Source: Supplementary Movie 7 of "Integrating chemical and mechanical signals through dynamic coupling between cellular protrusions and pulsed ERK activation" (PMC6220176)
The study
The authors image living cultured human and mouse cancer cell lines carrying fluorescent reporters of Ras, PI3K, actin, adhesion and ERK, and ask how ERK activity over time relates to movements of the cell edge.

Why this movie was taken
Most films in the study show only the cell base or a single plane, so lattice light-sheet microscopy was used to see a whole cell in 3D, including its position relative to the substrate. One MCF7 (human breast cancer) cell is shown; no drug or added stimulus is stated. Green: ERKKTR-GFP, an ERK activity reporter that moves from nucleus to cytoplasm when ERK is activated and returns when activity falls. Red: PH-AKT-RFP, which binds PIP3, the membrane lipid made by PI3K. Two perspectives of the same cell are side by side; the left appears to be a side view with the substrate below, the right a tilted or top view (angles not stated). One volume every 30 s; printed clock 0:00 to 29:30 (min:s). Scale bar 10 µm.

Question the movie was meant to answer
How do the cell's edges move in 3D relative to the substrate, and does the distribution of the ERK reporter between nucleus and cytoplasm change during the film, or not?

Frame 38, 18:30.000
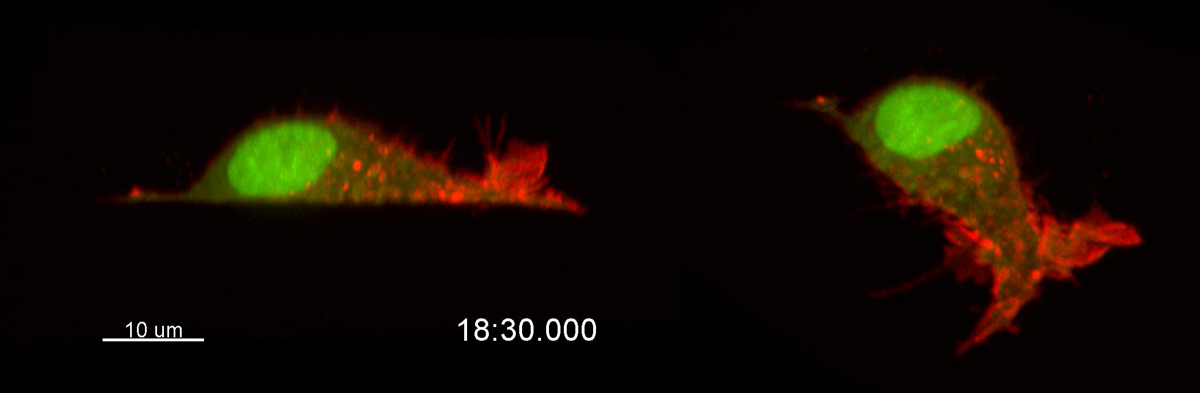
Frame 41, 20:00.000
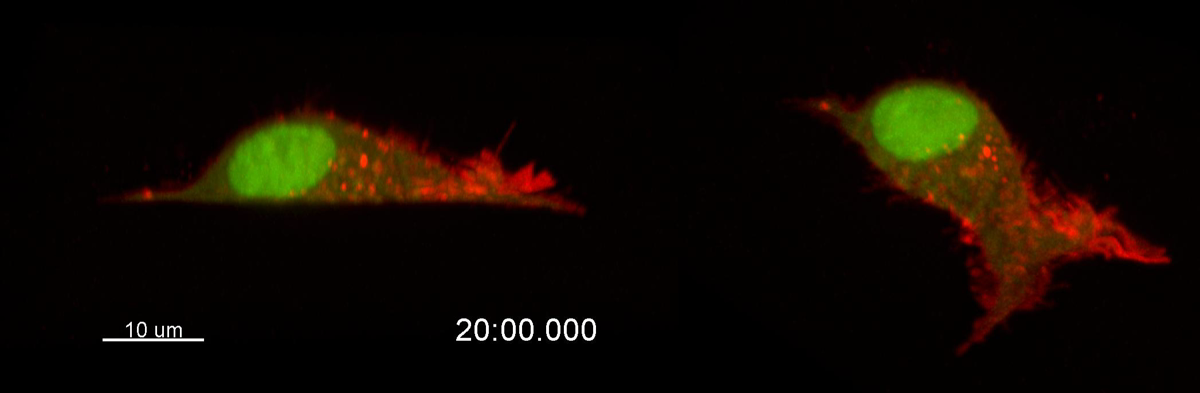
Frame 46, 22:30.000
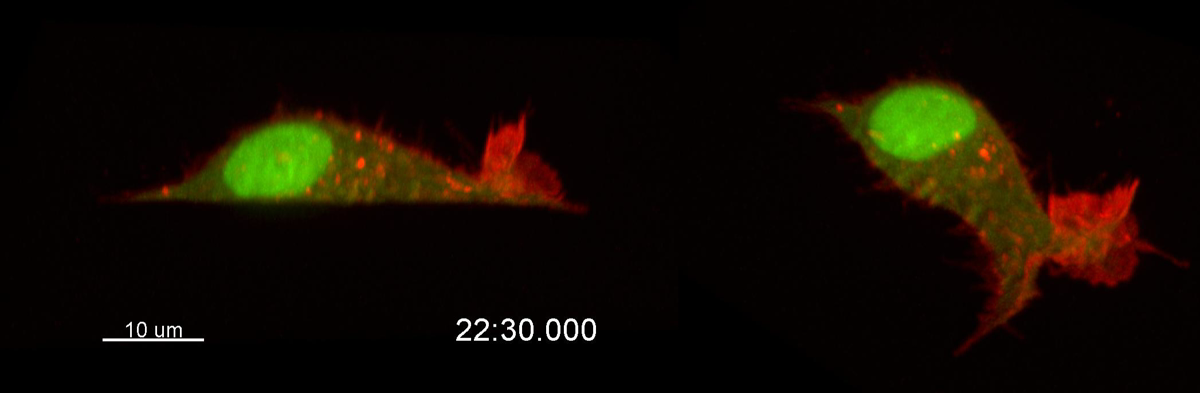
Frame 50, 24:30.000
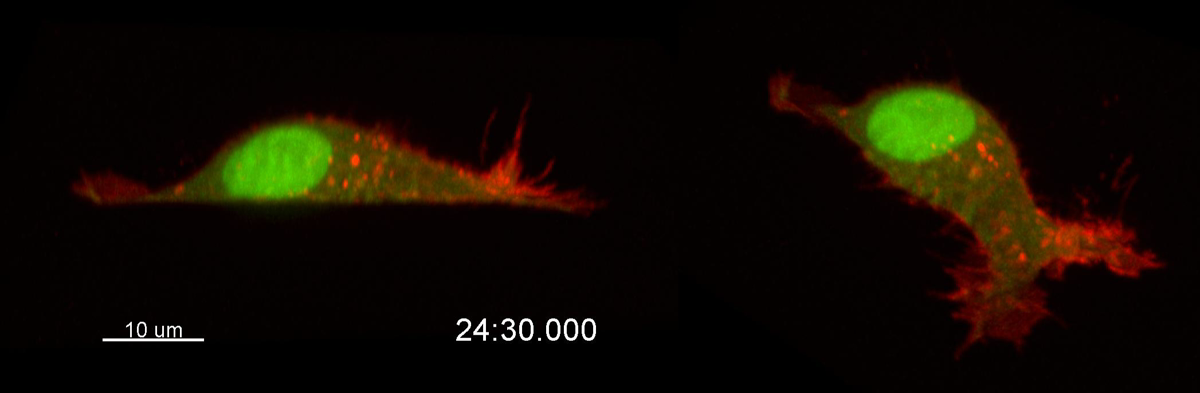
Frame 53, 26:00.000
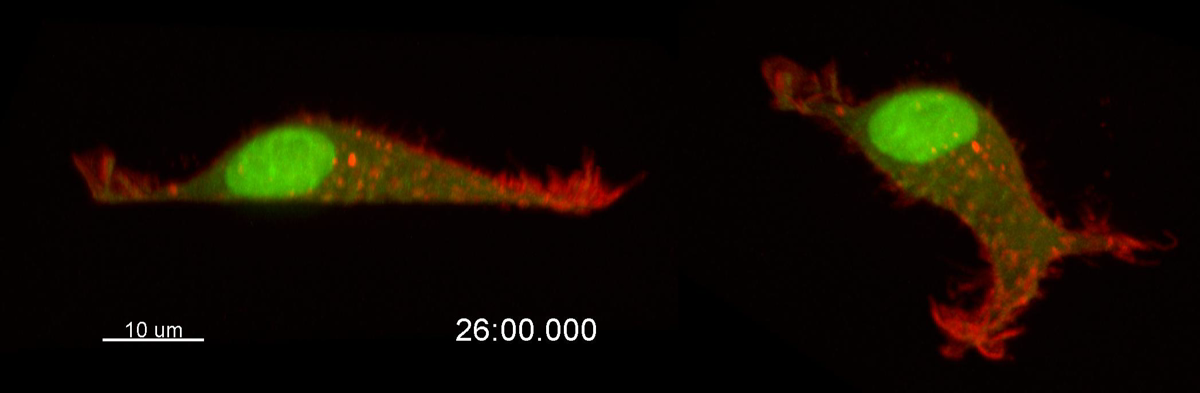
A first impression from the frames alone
Two quiet, distant edges restart protrusion within about a minute of the dominant ruffle's collapse. Seen: the outer ruffle is large at 22:30 and collapsed by 23:30. The tapered tip, narrow since about 18:30 apart from brief lobes, is refilling as a fan by 23:30-24:00. The short end, a low thin process for about ten minutes, sends out a sheet by 24:00 and widens it by 24:30. The short end lies roughly 40 µm from the outer ruffle in the side view. Inference: collapse may release membrane, lower tension or free a limited pool of actin regulators or PI3K, allowing both sites to fire. A shared input such as a receptor-signalling pulse would also explain the timing. This is one event and could be coincidence.

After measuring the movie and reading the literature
Two quiet cell edges restart almost together
Once in a half-hour film of one breast cancer cell, two resting edges at opposite ends began growing again within about a minute of each other while a large ruffle was just past its peak and not yet collapsed, a coincidence that chance could also give.

What cannot be settled comes first. This is one event in one cell, no edge was perturbed, and tension, Rac and receptor activity were not imaged. Cause is untested.

The cell has three active edges: a short end beside the nucleus, the tapered tip of a long extension, and an outer side branch. The first reader proposed that the first two restart after the outer ruffle collapses.

The restarts are real. The short end held 9.7 ± 0.6 µm² from 19:00 to 22:00, then reached 14 µm² at 23:30 and 42 at 26:00. The tip rose from about 32 to 38 and 70 µm² at the same times. Fitted area onsets, 22.65-23.2 and 22.9-23.4 min, hold across thresholds and borders, and both views show the regrowth.

The word 'collapse' is wrong for that moment. The outer ruffle peaked at 22:30 and by 23:30 had returned to its earlier plateau of about 65 µm²; it fell lastingly below plateau only at 24:30-25:00. Against my ordering, its bright area was already slightly low at 23:30, and its intensity began falling at about 23.0 min. So the restarts precede full collapse but cannot be separated from the first decline at 30 s sampling.

Is the coincidence more than chance? Not shown. Two of two to two of four short-end onsets have a tip onset within a frame, but 7-22% of shifted traces do as well. Outer drops do not predict the short end: 0 of 5 earlier episodes led to growth there, though it was then ending its own bout or quiet. The tip did grow after 4 of 9 flagged frames. Both edges also rose at about 2-2.7 min with the outer region empty.

Some evidence favours competition. Tip and outer branch change in opposite directions even with a gap between regions (r = -0.43, below every shift), and summed PIP3 signal is steady from 19 to 27 min. But the relation is absent in the first half (r = 0.03), and short-outer falls to chance when separated.

Only Movie 2 is comparable among five opened, and it shows no restart. The paper uses this film for ruffling without ERK activation; what I read reports no timing between edges, and its Fig. 5 model has scattered firings at several edges. Competing PIP3 fronts that lose hold with age are known in neutrophil-like cells. I rate independent or shared excitability at 60%, competition 28%, collapse as trigger 8%, artefact 4%. What remains is a corrected sequence of events.

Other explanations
1. Cell-wide competition through membrane tension or a limited pool, relaxing as the outer ruffle passes its peak. About 28%. For: the opposed rates and steady summed signal above. Against: the tip-outer relation is absent in the first half (r = 0.03) and present only in the second (-0.64); short-outer over the whole film falls to chance once regions are separated (r = -0.22, 26% of shifts lower); level correlations are no stronger than shifts (22% and 17%). Summed intensity varies from 221 to 1226 over the whole film.
2. Collapse itself as trigger. About 8%. For: the first fall from the 22:30 peak overlaps the restarts within one 30 s frame. Against: sheet area is at or above plateau until after both sites have begun; 0 of 5 earlier episodes restarted the short end; the late drop at 26:30 was followed by only +3 (short) and +1 µm² (tip).
3. Rendering, gain or region artefact. About 4%. For: both views are projections, not raw volumes. Against: both views show the restarts, gain is steady, onsets hold across thresholds.

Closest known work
Nearest: PMC10553818 (opened in passages). In HL-60 cells two optogenetic PI3K sites compete, and fronts become less able to suppress distant sites over time. Same: PIP3 fronts at distant edges, an ageing front yielding. Differs: stimulated, polarised neutrophil-like cells.
PMC4900667 (opened in passages): in neutrophils membrane tension inhibits actin assembly elsewhere and lets sites compete. Differs: perturbation, not spontaneous restart.
PMC13279283 (opened in passages): Rac protrusion raises tension and activates Rho at the far side. Differs: optogenetic front-back pair.
PMC6220176 (source): excitable protrusions in the same cell line.
Abstract only: PMC6413885 (protrusions as coupled excitable waves); PMC8042924 (lattice light-sheet of Rac1 ruffles).
Left as new: only the single timing description in a spontaneous MCF7 cell.

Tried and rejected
Fixed pool over the whole film: summed intensity varies over fivefold, rejected in that form; from 19 to 27 min it is steady (CV 0.10), so a limited pool late in the film stays open. Summed projected area rises from 103 to 150 µm² between 22:00 and 24:30, but projection hides folded sheets, so this does not exclude membrane reuse. Rule 'outer drop then restart': 0 of 5 earlier episodes for the short end, mixed for the tip. Short-tip rate coupling over the whole film: r = 0.26, not significant. ERK pulse as shared cause: cytoplasm/nucleus green ratio drifts from 0.30 to 0.39 with no step at 22-25 min, which does not exclude a receptor signal below ERK threshold. CORRECTION: a lobe on the left flank of the extension also grows, 0.5 µm² at 23:00, 2.7 at 23:30, 11.4 at 25:00, 1.2 at 26:00; my first version misquoted it. It starts with the other two and mildly favours a shared cause.

